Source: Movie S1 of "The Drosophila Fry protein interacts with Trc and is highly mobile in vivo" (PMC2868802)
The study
The authors made a fly transgene encoding Fry, a very large protein needed for normal polarized growth of epidermal cell extensions, with a Myc tag at one end and GFP at the other. They use it to study Fry's location and behaviour in living cells, and its relation to the kinase Tricornered.

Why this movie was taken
It is a FRAP (fluorescence recovery after photobleaching) experiment on a growing sensory bristle of a living pupa, about 44-48 h after puparium formation, with the thorax exposed. Green is Myc-Fry-GFP. The text gives the genotype for bristle FRAP as actin-GAL4/UAS-myc-fry-GFP in a fry null background; the caption does not repeat it. An intermediate segment of the bristle was laser-bleached and then followed. Single panel, confocal, 63x objective. Methods state about 3 s per time point, but the related figure uses about 6.4 s; this file's interval, scale, bristle orientation and whether a pre-bleach frame is included are not stated.

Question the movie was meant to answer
Does Fry-GFP fluorescence change in and around the bleached segment over time, and if so, how fast and from where?

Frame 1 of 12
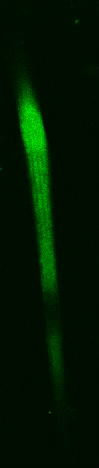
The system is a single growing bristle, the extension of one polyploid shaft cell. In other work, such bristles elongate mainly at the tip, stiffened by membrane-attached bundles of crosslinked actin around a microtubule-rich core, and cytoplasm from the cell body supplies the materials. Fry, a very large protein, works with the kinase Tricornered to keep this outgrowth unbranched and straight. Here Myc-Fry-GFP fills the shaft and is strongest in one broad end region. Orientation is not given. The shaft narrows by nearly half from this end to the dim one, and wild-type bristles taper toward the tip (PMC4736040), so the broad end could be the base; it could instead be a distal tip enriched in Fry. Greater thickness or better focus could add to its brightness. Faint lengthwise streaks in the shaft probably reflect Fry cytoplasm lying between or along actin bundles.

The bristle already appears bleached: Fry-GFP falls to about a fifth of the level expected from its surroundings in a segment roughly three shaft widths long, with signal continuing on both sides, much brighter on one side. The shaft outline carries on through the gap, so the cell is probably intact and has lost only fluorescence there. The experiment now asks whether unbleached Fry enters. Freely mobile Fry should refill the gap within seconds to tens of seconds, from both sides but more from the richer one; Fry anchored to the cytoskeleton would leave it dark. Directed transport could favour one edge.

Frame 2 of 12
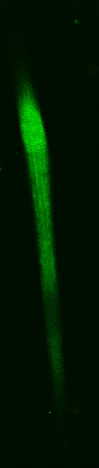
Unbleached Fry is already moving into the bleached segment, so much of the protein there is mobile rather than locked onto the cytoskeleton. Within one frame, a few seconds if the stated intervals apply, Myc-Fry-GFP in the middle of the gap nearly doubles. The segment is still a distinct dark band, at about half the level expected from the shaft on either side, but both of its edges have softened. The shaft just outside the richer edge loses about 7% of its signal, as expected if it is giving up Fry to the gap.

The part of the gap next to the dim shaft fills about as much, in proportion, as the part next to the rich shaft. Fry is therefore probably entering from both sides, although the dim side has little to give and its own loss is too small to be sure of yet. A graded refill without visible moving particles fits diffusion through the cytoplasm between the actin bundles. Motor transport of small, unresolved complexes could contribute. The speed argues against new synthesis, and the matching loss next door argues against GFP regaining its fluorescence in place.

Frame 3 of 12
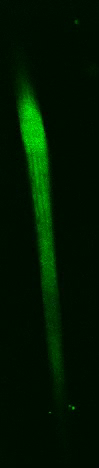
Fry keeps moving into the bleached segment, more slowly now that the concentration difference is smaller. Myc-Fry-GFP there gains a further 28% or so and reaches about two thirds of the level expected from its surroundings. The segment is still visible as a shallow trough, slightly darker than the dim shaft beyond it. The donor shaft between the broad end and the gap loses another 5%, much more than the broad end does, which fits Fry spreading out of it and not just bleaching by the imaging itself.

The dim far shaft next to the gap is also a few percent down since the first frame, so it is probably supplying Fry too, though far less in total than the richer side. The trough fills roughly where it was made and does not travel along the shaft. This favours diffusion from both sides over a one-way flow, and no Fry particles are seen travelling inside the shaft. The new bright specks lie outside the bristle and are not evidence of transport.

Lengthwise dark streaks persist in the donor shaft, probably actin bundles that exclude Fry. If so, mobile Fry would be moving through the cytoplasm between them.

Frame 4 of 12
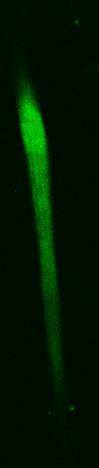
Fry continues to refill the bleached segment at a slowing pace: Myc-Fry-GFP there rises by about another 13% and now reaches roughly three quarters of the level expected from the shaft around it. A faint trough remains. The flanks keep paying for it, with the donor shaft and the dim shaft beyond each losing about 4%. A fast start followed by a steadily slower gain is what diffusion predicts, because the flow weakens as the local difference shrinks and Fry must come from farther away.

The broad end is still bright, and it still gives way abruptly to the streaked shaft at the same place. Freely diffusing Fry should blur a true concentration step like this, so the step more likely reflects more Fry-accessible cytoplasm in the optical section, where excluding bundles are absent or out of focus. Local Fry binding is an alternative. The lengthwise dark streaks also persist, fitting a stable scaffold, probably actin, with mobile Fry between its bundles.

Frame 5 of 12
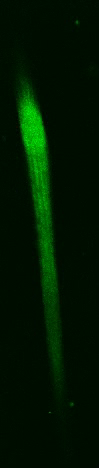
Fry is still accumulating in the bleached segment, where Myc-Fry-GFP gains about 8% over this interval. The last trough disappears: brightness now falls continuously from the donor shaft, through the former gap, into the dim shaft beyond. The segment nevertheless remains underfilled compared with its neighbours, so a smooth-looking profile is not yet the end of recovery. The flanks barely change in this single interval, but both remain clearly dimmer than at the start, as expected of the donors.

The broad end is about 4% dimmer than in the first frame, little more than the fading of the whole bristle, so it has exported at most a small share of its Fry. Most of the changing grain inside it is noise and not evidence of Fry particles. The dark lengthwise streaks in the neighbouring shaft hold the same pattern, which supports a stable scaffold, probably actin bundles, with mobile Fry around it.

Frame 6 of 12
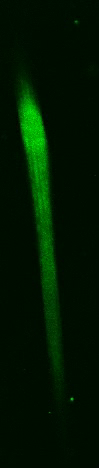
Fry goes on entering the former bleached segment, with a gain of about 5%, while the donor shaft and the dim shaft beyond each lose about 4%. Fry is therefore still being shared out from both sides, and the segment now reaches roughly nine tenths of the level expected from its neighbours. The dim shaft does not fill up as the wave of recovery passes; it loses signal, as a second, smaller donor should. A small focus change could exaggerate that loss.

The wider decline of Myc-Fry-GFP from the rich end to the dim end remains. Protein mobile enough to refill the gap should also be evening out its concentration over neighbouring stretches, although equalizing the whole bristle would take longer. Part of this decline therefore probably reflects less Fry-accessible cytoplasm in the optical section, as the shaft narrows or leaves focus; its far end fades out without a sharp boundary. Slow long-range diffusion, or Fry retained nearer the broad end, could also maintain the slope.

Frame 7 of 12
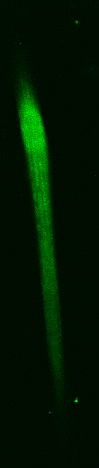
Fry still enters the former bleached segment, where Myc-Fry-GFP rises by about another 5%. The dim shaft beyond slips a little further, now about 16% below its first level, roughly three times the fading of the bristle as a whole. That supports the view that it has given up Fry to the gap and not received a passing surplus. The donor shaft on the richer side holds steady over this interval: Fry it loses to the gap is probably being replaced from farther up the shaft, which has also dimmed slightly since the start.

The bright zone of the broad end keeps its length, and the dark streaks, probably actin bundles, end at the same border as before. The scaffold and the focus are therefore both stable here, so the refilling reflects Fry moving within a fixed shaft.

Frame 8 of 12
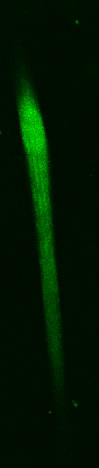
Fry keeps filling the former bleached segment, but the gain is down to about 3%. Its signal is now more than three times the starting value and within about 5% of the level expected from its neighbours. The donor shaft next to it is steady, while the stretch nearer the broad end goes on dimming slowly and has lost about 11% since the start, about 8% once fading of the whole bristle is allowed for. Depletion has thus spread outward from the gap into more distant shaft, as expected when diffusing Fry is drawn from ever farther away.

The broad end meets the streaked shaft at the same fairly sharp border. It has dimmed by only about 5%, close to the overall fading, so the refill has come mainly from the shaft and little of the broad end's Fry can be shown to have left. The lengthwise dark streaks remain in the same stretch of shaft, as expected of a stable scaffold with mobile Fry between its bundles.

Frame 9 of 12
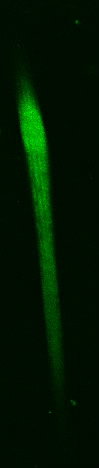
Fry in the former bleached segment has drawn level with its surroundings: after a further gain of about 2%, Myc-Fry-GFP there fits the decline expected from the shaft on either side. The gap filled roughly in place, without a dark zone moving off along the shaft. A one-way stream of transported Fry would probably have carried the bleached stretch along with it, so exchange in both directions, as in diffusion, fits better.

Fry's great size need not rule out diffusion. For compact proteins, diffusion slows only with roughly the cube root of mass, so even a protein of several hundred kilodaltons can cross a short segment in seconds unless it binds its surroundings or forms large complexes.

The upper donor shaft still dims slightly, so Fry is probably still being evened out over longer distances. The broad end keeps its fairly sharp border with the streaked shaft, so this interval does not separate local Fry enrichment from an effect of scaffold and focus.

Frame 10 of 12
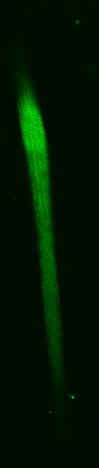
Fry redistribution is almost over. Myc-Fry-GFP in the former bleached segment gains perhaps another 2-3% and merges fully into the decline along the shaft. The dim shaft beyond has stopped losing signal; its change over this interval is within frame-to-frame variation. With the local differences gone, mobile Fry can keep exchanging between neighbouring stretches without much altering the average.

The bristle itself does not visibly lengthen or change shape. In other work, bristles grow up to about 350 micrometres in a day (PMC4510591), or roughly 15 micrometres per hour on average, far less than a micrometre over one interval of a few seconds. The refill was therefore Fry redistributing within an essentially fixed shaft, not material added by growth.

The dark streaks persist beside the broad end, again fitting a stable scaffold, probably actin bundles, with mobile Fry between them.

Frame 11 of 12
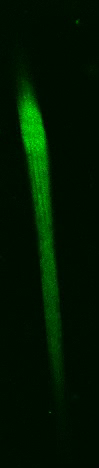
Fry is close to a steady distribution: the change in the former bleached segment, about 1%, is now at the limit of what can be told from noise, and the dim shaft beyond stays level. A steady level does not mean Fry has stopped moving, only that entry and exit nearly balance.

The lengthwise streaks beside the broad end are as distinct as before, and they say something about where mobile Fry can go. A protein that refills a whole segment within several frames should cross the narrow width of a streak far faster, erasing any simple difference in concentration. The dark streaks are therefore probably space that Fry cannot enter, such as tightly packed actin bundles. Alternatively, the brighter lines between them could include some Fry held on a lengthwise scaffold, possibly microtubules. Bleaching within this streaked stretch would help separate the two, because bound Fry there should recover more slowly.

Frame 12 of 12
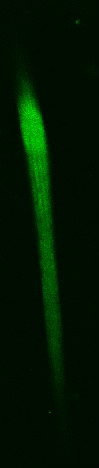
Fry ends the movie near a plateau: Myc-Fry-GFP declines smoothly through the former bleached segment, whose last gain is about 1%. The streaks beside the broad end keep the same pattern and contrast.

About half of the observed refilling took two intervals, roughly 6-13 s if the stated timings apply and no frames were skipped, and about nine tenths took seven, roughly 21-45 s. Most of the Fry came from the richer side, but the dim side also lost signal beyond the general fading. A large share of Fry in the shaft therefore moves freely enough to supply distant parts of the bristle, probably by diffusion, and does not behave as a fixed structural component.

No dark band remains where Fry was bleached, so a large bound fraction in that segment is unlikely, although without a pre-bleach frame a small one, perhaps the part acting with Tricornered, could go unseen. GAL4-driven Fry may also exceed its binding sites and exaggerate the mobile pool, and any GFP-bearing fragments would move fast.

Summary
A growing bristle is a long extension of one shaft cell, and cytoplasmic proteins must travel along it to reach distant parts. In other work, peripheral actin bundles stiffen the shaft and Fry, with Tricornered, keeps its outgrowth unbranched. Here Myc-Fry-GFP filled the shaft and was brightest in one broad end region. At frame 1 an intermediate segment, about three shaft widths long, was already bleached to about a fifth of the level expected from its surroundings. Fry then entered quickly at first and ever more slowly: signal in the gap nearly doubled by frame 2 (about 3-6 s, if the stated intervals apply), the trough vanished into a continuous decline by frame 5 (about 12-26 s), and the segment drew level with its neighbours by frame 9 (about 24-51 s). Only the last two intervals, to frame 12 (about 33-70 s), were steady within noise. The shaft on both sides dimmed as the gap filled, as expected of donors, and depletion spread slowly up the richer side. The bristle did not visibly grow. Much of the Fry is therefore mobile, probably diffusing between stable actin bundles, although unresolved transport could contribute.

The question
Yes, fluorescence changes in and around the bleached segment. Signal in the gap rose about 3.6-fold. Half of the observed gain took about two intervals, roughly 6-13 s, and nine tenths about seven, roughly 21-45 s; the interval is uncertain. Most Fry came from the brighter adjoining shaft, which fell by about 20%. The dim shaft beyond fell by about 16%, so it probably contributed too, but it holds far less Fry. Imaging itself probably explains a fading of about 5% over the whole bristle; a focus change could add to the loss at the dim end. The trough filled roughly in place, which favours diffusion from both sides over one-way transport but does not prove it. Whether the richer side lies toward the tip or the cell body is unknown: the taper suggests the base, but orientation is not given. No dark band remains at the end, so a large bound fraction there is unlikely; without a pre-bleach frame, the exact mobile fraction cannot be calculated.

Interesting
1. Dark lengthwise streaks near the broad end keep the same pattern and contrast in all 12 frames although Fry is mobile. They are probably actin bundles that exclude Fry. Confidence is moderate. Image Fry with a live actin marker, and test whether the streaks vanish when bundling is disrupted.

2. The broad end keeps a fairly sharp step in Fry signal through frame 12, about 1.6 times the adjoining shaft, although Fry refills the shaft quickly. This could be local Fry retention, or simply more accessible cytoplasm or better focus. Confidence in the step is high, but in retention low. Compare Fry with a co-expressed inert red protein in z-stacks, and bleach the broad end itself.

3. Recovery has a slow tail: gap signal still rises between frames 4 and 10 while depletion creeps up the richer shaft. This could be diffusion drawing on ever more distant Fry, or brief binding that delays part of the pool. Confidence in the tail is high, but in binding low. Bleach segments of different lengths: a diffusive tail should lengthen with the segment, whereas a binding tail should not.

